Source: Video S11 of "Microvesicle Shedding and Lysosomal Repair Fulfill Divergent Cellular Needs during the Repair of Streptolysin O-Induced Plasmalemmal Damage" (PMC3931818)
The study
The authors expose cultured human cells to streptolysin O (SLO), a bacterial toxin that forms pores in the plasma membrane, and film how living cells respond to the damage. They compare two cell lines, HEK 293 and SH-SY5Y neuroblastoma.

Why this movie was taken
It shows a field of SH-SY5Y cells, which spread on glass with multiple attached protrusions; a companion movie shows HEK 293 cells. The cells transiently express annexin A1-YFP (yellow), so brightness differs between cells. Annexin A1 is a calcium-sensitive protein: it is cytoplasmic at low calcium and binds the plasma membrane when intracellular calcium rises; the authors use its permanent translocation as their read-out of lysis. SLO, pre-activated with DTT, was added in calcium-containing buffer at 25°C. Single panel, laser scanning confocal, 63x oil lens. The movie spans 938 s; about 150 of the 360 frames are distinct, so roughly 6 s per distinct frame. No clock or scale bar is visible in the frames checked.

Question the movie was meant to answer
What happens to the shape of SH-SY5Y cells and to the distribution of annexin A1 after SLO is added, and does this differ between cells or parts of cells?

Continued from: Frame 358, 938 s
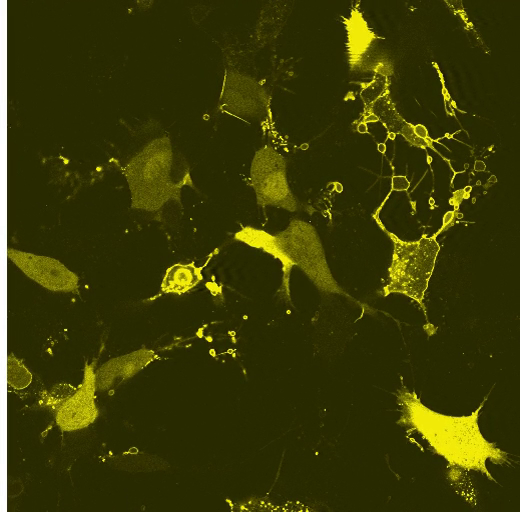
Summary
Each cell's annexin A1 response reflects how calcium entry through SLO pores, probably counteracted by pumps and repair, balances in its body and processes. Annexin stays diffuse until about 100-105 s, when process tips begin to label, perhaps because they have much membrane for little cytoplasm. From about 150 s the forked cell's body clears as annexin collects on its branches and puncta; later it also lines the nucleus, and it stays bound to 938 s, consistent with lysis. Its neighbour, the compact cell and the lower-edge cell take the same course by about 260 s, two small cells at about 500-560 s and a left-edge cell only at 862-938 s.

Other bodies hold or regain free annexin while their processes bead, fragment or withdraw. The elongated cell clears at about 365-440 s, largely refills by 460 s, clears again at 736-793 s and refills once more. The triangular cell loses its process, then clears partly and recovers. The teardrop-shaped cell recovers only in part: its nucleus is 2.4 times as bright as its cytoplasm at 257 s and still 1.7 times at 599-938 s, against equal at the start.

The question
The movie answers partly. After SLO, processes thin, bead and form hollow swellings, and several bodies contract; even the spindle-shaped cell, whose annexin stays diffuse, covers about a fifth less area at 938 s than at 0 s. Annexin A1 binds many processes before bodies. By 257 s the forked cell is depleted with puncta, while the crescent-shaped and spindle-shaped cells stay diffuse, and these contrasts persist at 938 s. Responses therefore differ clearly between cells and within them. Lysis is less certain: there is no calcium or permeability dye, focus drifts, overall brightness steps up at 478 and 725 s, and the brightest cells saturate. In the authors' toxin-free HEK 293 movie annexin stays largely diffuse, but no matching SH-SY5Y control was seen, and one field cannot separate toxin dose from cell sensitivity.

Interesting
1. Nuclear rims may mark irreversible injury. They come after cytoplasmic clearing (about 50 s later in the left-edge cell) and rimmed cells keep bound annexin, whereas the elongated and teardrop-shaped cells, which refill, keep filled, rimless nuclei. Many HEK 293 cells in the companion movie also end with rims. The association is moderately convincing, but cells are few. Test with nuclear-targeted calcium sensors, an envelope marker and a permeability dye.

2. The forked cell's branch ends in an annexin-lined, hollow swelling, rounded at 599-725 s and polygonal near the glass at 938 s. Membrane may remain continuous and tethered after its cytoplasm empties. The structure is clear but its cause uncertain. Test with an independent membrane dye, cytosolic and actin reporters, and z-stacks.

3. Damage does not obviously spread by contact: the crescent-shaped cell stays diffuse although two cells touching it, the small one and the left-edge one, translocate at about 499-599 s and 862-938 s. Toxin binding, cholesterol or repair capacity may vary. The contrast is clear, its cause unknown. Test with fluorescent SLO and calcium imaging in the same cells.

